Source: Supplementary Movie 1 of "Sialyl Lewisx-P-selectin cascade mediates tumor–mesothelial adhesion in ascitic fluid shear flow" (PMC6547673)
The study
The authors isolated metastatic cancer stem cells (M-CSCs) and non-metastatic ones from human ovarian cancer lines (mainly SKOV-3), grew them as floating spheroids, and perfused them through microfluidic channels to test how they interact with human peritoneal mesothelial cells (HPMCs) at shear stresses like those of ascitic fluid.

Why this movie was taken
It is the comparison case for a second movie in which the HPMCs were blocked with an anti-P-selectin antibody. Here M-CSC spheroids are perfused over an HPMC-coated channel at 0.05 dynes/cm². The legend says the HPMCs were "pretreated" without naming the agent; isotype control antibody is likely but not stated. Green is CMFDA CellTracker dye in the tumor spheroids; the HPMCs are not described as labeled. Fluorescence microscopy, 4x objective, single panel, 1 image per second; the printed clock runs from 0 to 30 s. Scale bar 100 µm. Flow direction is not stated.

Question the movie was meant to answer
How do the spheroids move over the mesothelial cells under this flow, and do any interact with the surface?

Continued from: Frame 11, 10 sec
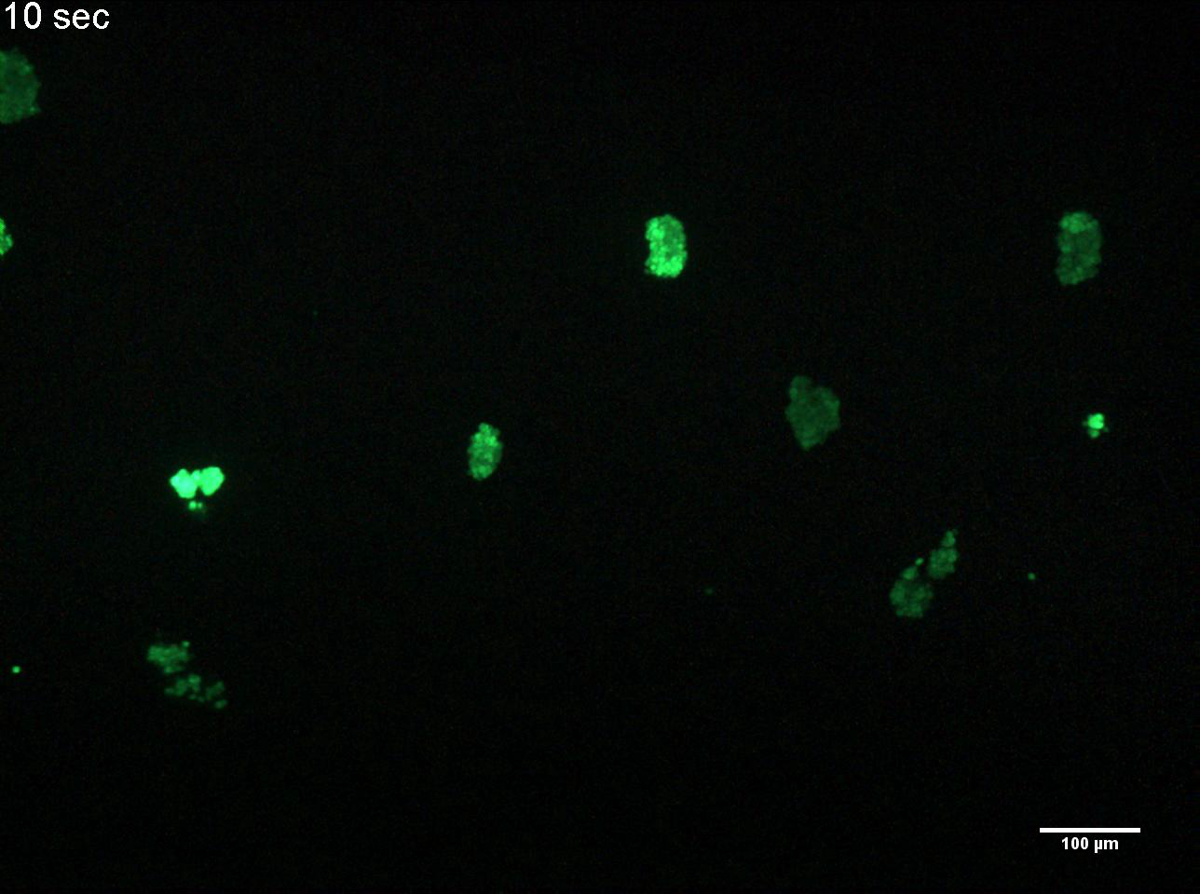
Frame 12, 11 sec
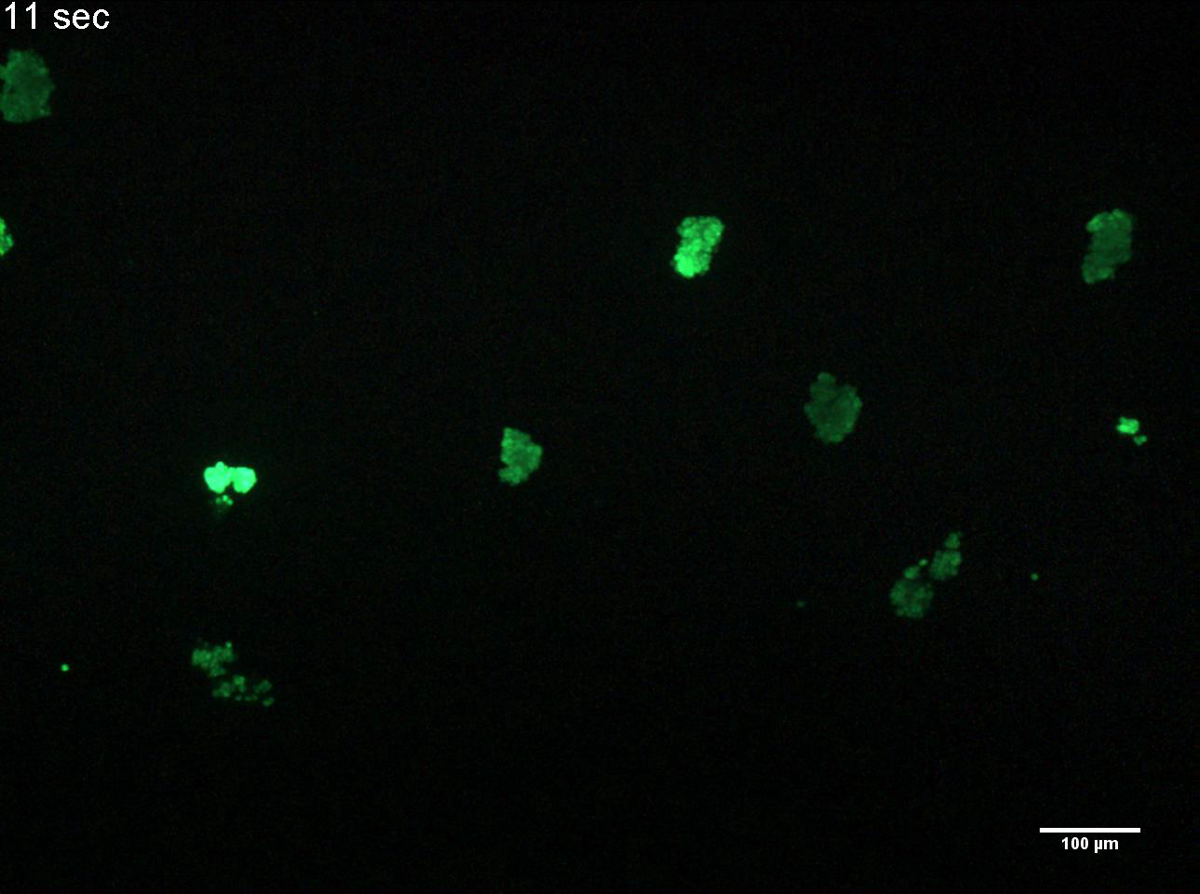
The mesothelial surface now appears to hold the loose two-lobed M-CSC aggregate at more than one place. One lobe does not measurably move, and the other, swinging downstream a moment ago, advances only about 4 µm. A body pinned at one point should keep swinging until it trails downstream. This one has stopped obliquely, as if the second lobe had also made contact, through bonds or snagging. The stream along this line has not stalled, because the high speck approaching from upstream still covers about 92 µm.

The shared slowing near the downstream spheroids was brief: the farthest-downstream, brightest and rear aggregates and the small cluster recover to about 29–36 µm/s. Because the speck does not speed up with them, its own slowing may instead reflect sinking. The large aggregate beside the stopped one remains at about 19 µm/s and keeps a similar outline, so it is probably still braked. The possible single cell creeps about 4 µm, and the upstream-edge cells stay held.

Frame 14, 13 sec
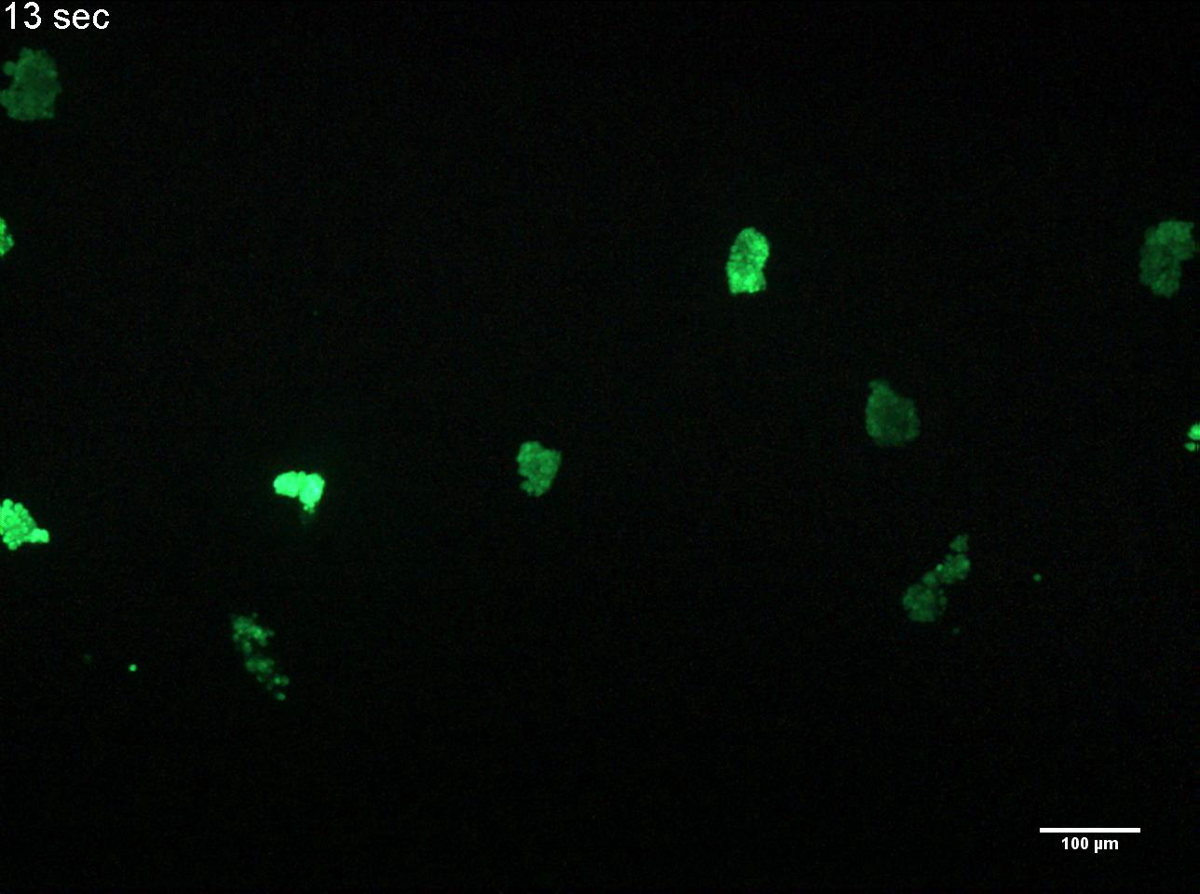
Contact with the mesothelium probably still slows individual M-CSCs and clusters, but the hold on the loose two-lobed aggregate looks like slow slippage. Both lobes creep forward, the upstream lobe by about 13 µm in 2 s, so my reading of it as pinned in several places was too strong.

The clearest contrast is between two single-cell-sized bodies. The one upstream travels about 34 µm/s, roughly as expected for a free cell near the wall at this shear, while the one beside the two-lobed aggregate creeps under 2 µm/s. Contact probably retards the slow one, although local flow could differ.

The very bright spheroid probably makes a half-turn: its lobes overlap and separate, and its small piece goes from near the trailing lobe to the leading one. It advances about 69 µm, close to half its perimeter, so rolling with little slip is plausible without identifying the bonds.

The rear large aggregate brakes to about 10 µm/s; the middle one lurches from 16 to 43 µm/s.

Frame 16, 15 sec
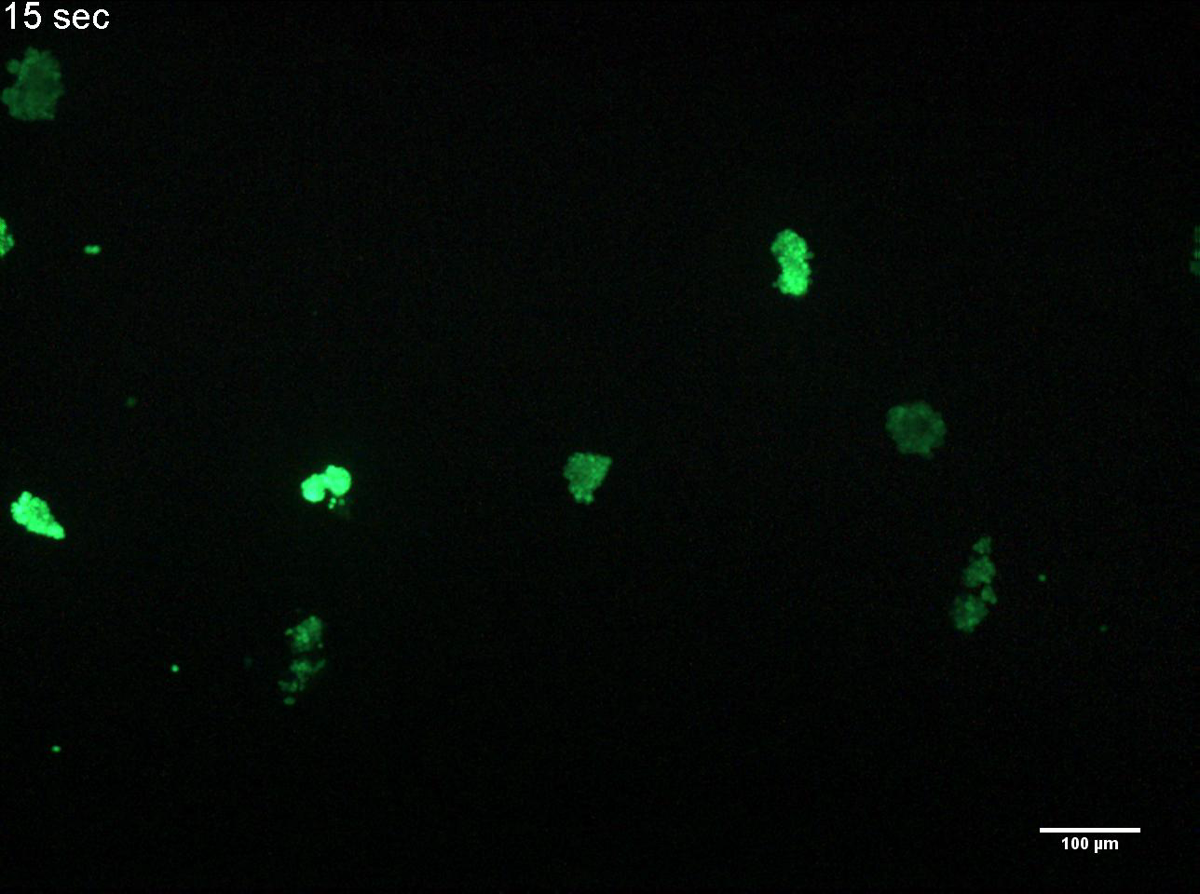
The mesothelial surface now appears to be holding a whole large M-CSC spheroid: the aggregate at the upstream edge creeps only about 1 µm/s without turning. Nearby, a doublet appears beside the still-held edge cells and covers about 59 µm in a second, so fluid is moving there. Several contacts could hold the spheroid, but bonds cannot be told from snagging.

The loose two-lobed aggregate is breaking free. Its upstream lobe speeds to about 23 µm/s, while the other lags at about 12, so drag may have shifted to a second contact. Upstream, the other loose aggregate pivots: one end sweeps about 54 µm as its tail creeps under 10, although unequal heights in the shear could do this too.

The stream may have eased again: specks cover about 72–86 µm/s and the free-moving single cell slows to about 21. The very bright spheroid drops more, to about 13, and stops tumbling, and the middle one falls to about 12, so extra contact drag is likely.

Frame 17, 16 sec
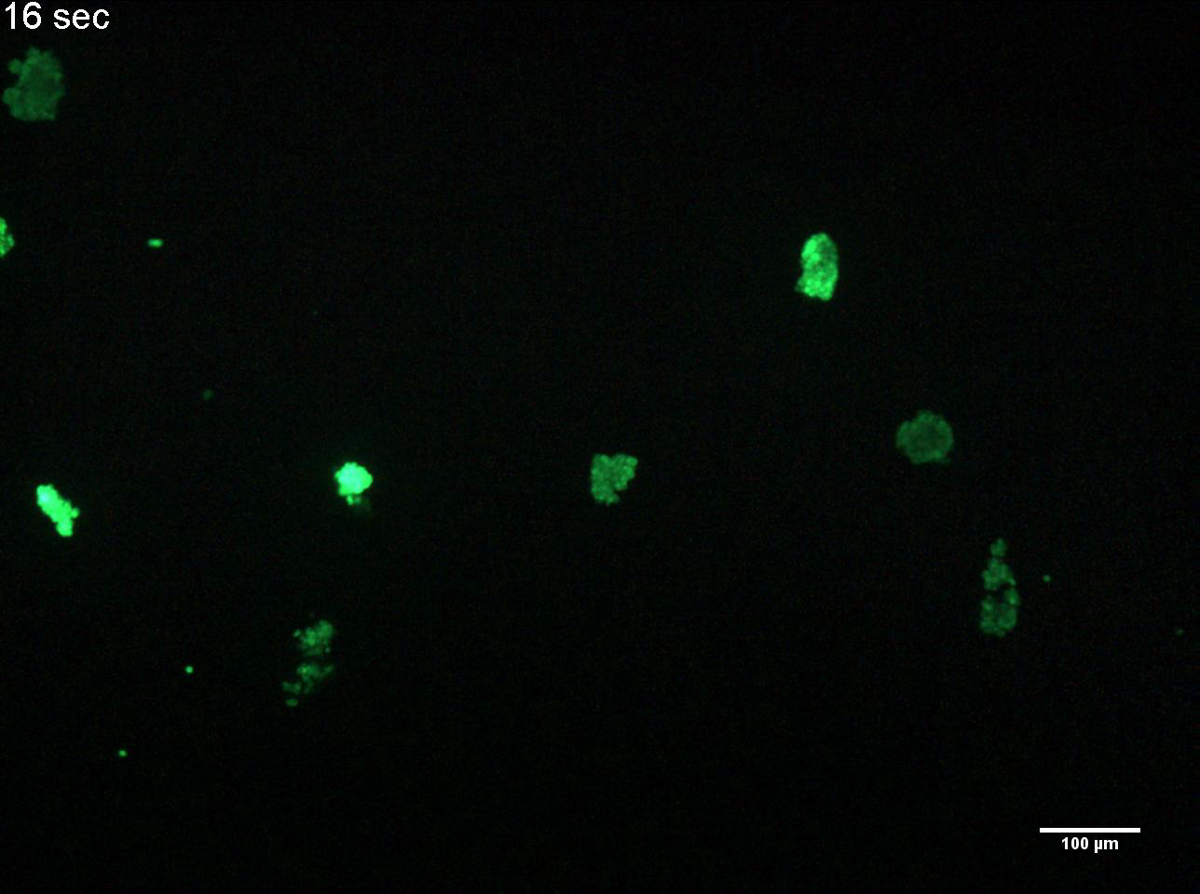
The large M-CSC spheroid at the upstream edge is still nearly stationary, probably held by the mesothelial surface: it moves only about 1 µm without turning, and the edge cells do not measurably advance. The doublet passing nearby covers about 62 µm, so the fluid has not stalled there.

The very bright spheroid's brake was brief. Its speed roughly doubles from about 13 to 24 µm/s as its two lobes overlap again, while drifting specks still cover only about 67–76 µm. Without a faster stream, a local contact giving way is more likely, although a new tumbling angle could do the same.

The upstream loose aggregate has gone from pivoting to creeping, about 8 µm at the end that swept and 4 µm at its tail, so a second contact may have formed. The downstream loose aggregate continues to slip free: one lobe covers about 29 µm and the other about 16–18, and they now lie across the flow. The middle large spheroid moves about as far sideways as downstream (10 µm each), perhaps steered by an off-centre contact.

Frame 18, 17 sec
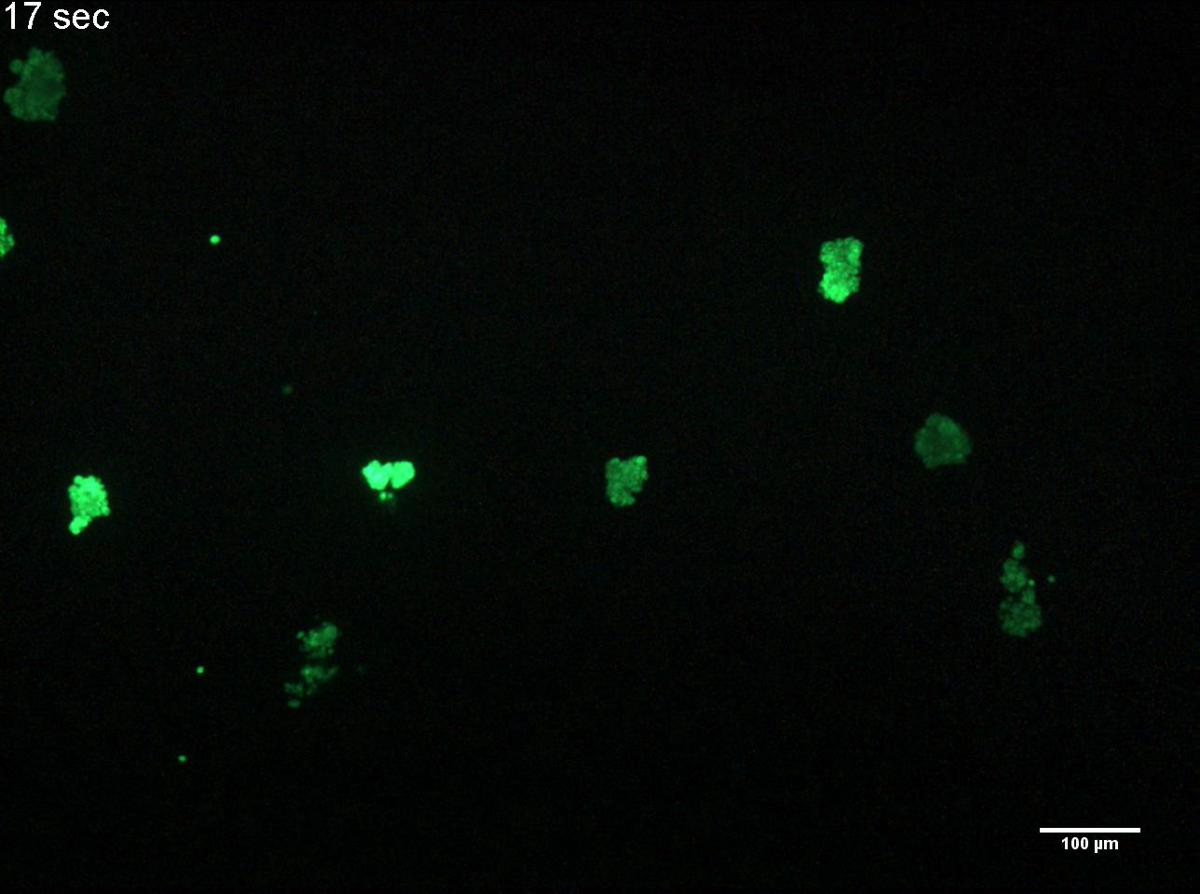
Clusters on neighbouring flow paths now move very unequally, as patchy mesothelial contact could produce, while some M-CSC spheroids roll or tumble on. The very bright one speeds up again, from about 24 to 35 µm/s, and its lobes separate along the flow, so its tumbling has resumed and its brake was temporary. The bright aggregate behind it covers about 31 µm and turns from a narrow to a broad profile.

The upstream loose aggregate creeps only about 2–5 µm, continuing its second-long near-stop; several contacts or snagging could explain that. Two single-cell-sized bodies just upstream of it cover about 58 and 12 µm, so fluid is moving nearby. The slower one travelled more than 30 µm/s when it came in and has slowed smoothly, which fits a cell settling onto the layer better than sudden capture.

The downstream loose aggregate's lobes now advance together at about 20–24 µm/s, consistent with a more even drag after its release. The large upstream-edge spheroid and the edge cells remain nearly still.

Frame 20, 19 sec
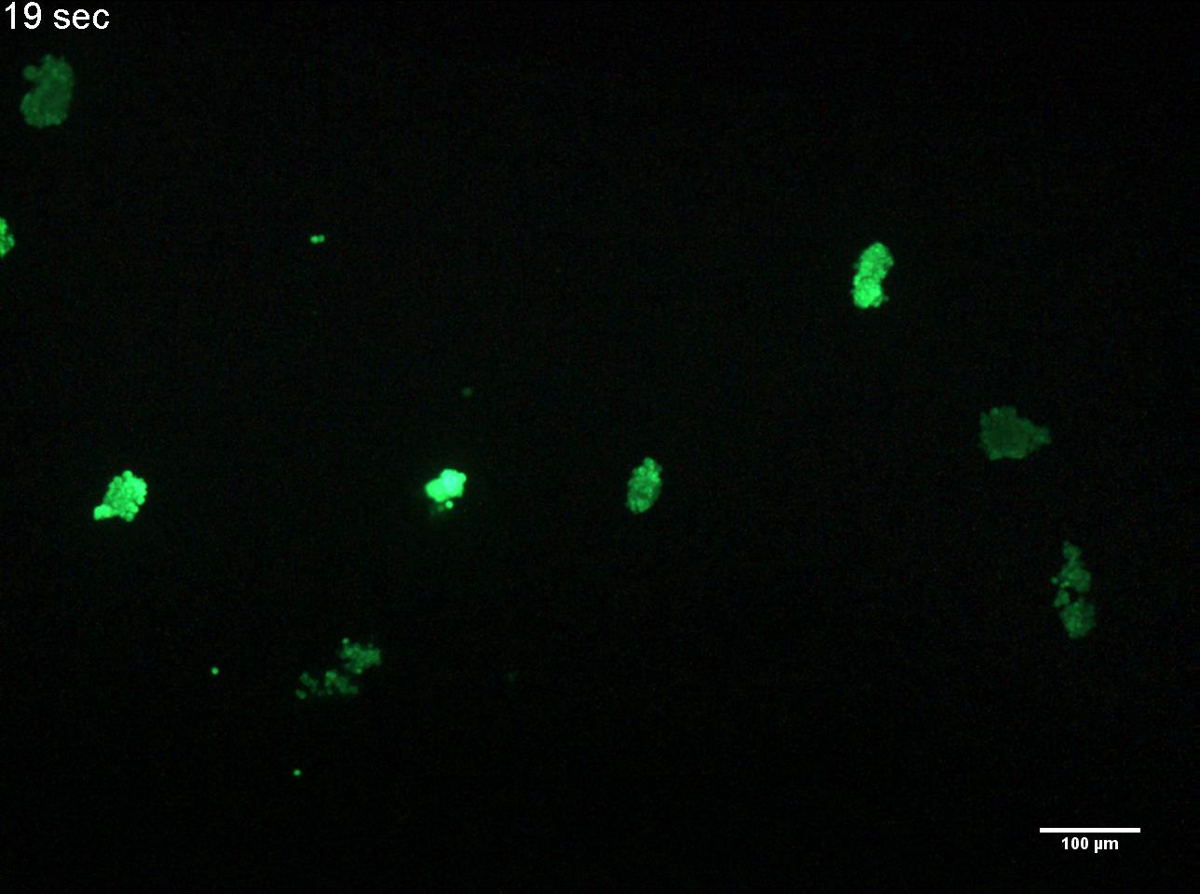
The large M-CSC spheroid at the upstream edge is starting to move, so any mesothelial hold on it is probably loosening. It creeps about 4 µm, then 9 µm, and its outline changes. The brightest downstream spheroid similarly goes from about 8 to 24 µm/s. Neither fits a stronger stream: specks and the doublet (62 to 41 µm) slow over the same second, as do the very bright spheroid and its follower, so weakened contacts are more likely, though a new tumbling angle could contribute.

The clearest sign of surface contact is the possible single cell downstream. The loose aggregate, still moving about 27 µm/s, overtakes it, yet the cell advances only about 4 µm in 2 s, assuming it is the same one. It probably adheres to, or is lodged on, the layer.

The upstream loose aggregate's near-stop ends in another pivot: its front covers about 45 µm while its tail moves under 10, consistent with a tail tether. The upstream-edge cells stay held.

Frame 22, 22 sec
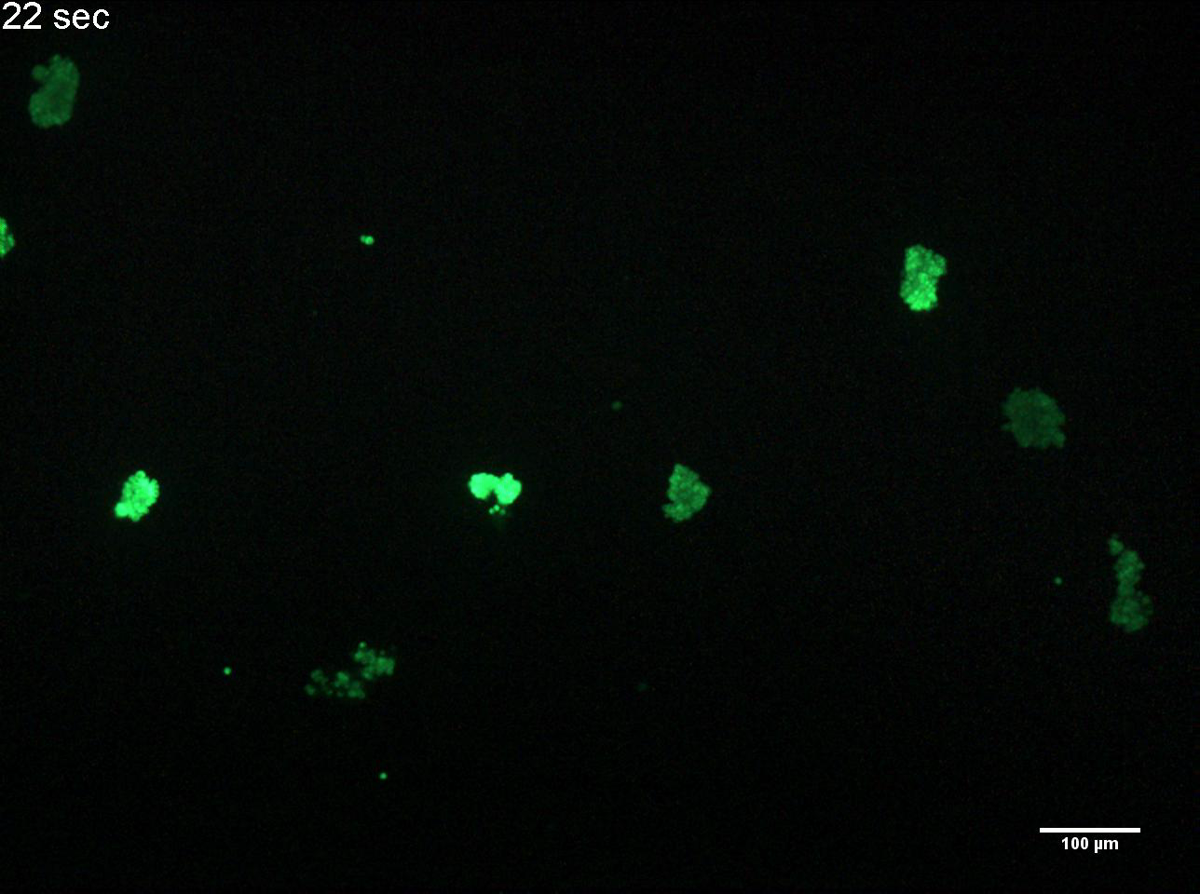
Some M-CSC clusters stay slow while neighbours travel past, so the drag on each probably depends on its own contact or height. The clearest case is the possible single cell downstream: the loose aggregate has now moved clear, about 53 µm further on, while the cell moved only a few micrometres, strengthening adhesion or lodging over free drift.

The upstream loose aggregate has nearly stopped after its pivot, with about 14–17 µm at its front and 5 at its tail, while a single-cell-sized body passing alongside covers about 85 µm. The large upstream-edge spheroid advances only about 6 µm with much the same outline, so the loosening I reported was partial. The bright follower pauses, covering about 3 µm and then 12 as it turns slightly, as if a contact gave way.

The very bright spheroid's lobes separate again, so it is still tumbling. The dim downstream aggregate moves about 24 µm downstream and 15 sideways. Drifting specks keep similar steps (about 72 and 77 µm) although the clock skips a second, so there was no stall. The doublet meanwhile slows smoothly, from about 41 to 29 and then 21 µm per step, as a cell pair settling toward the layer would.

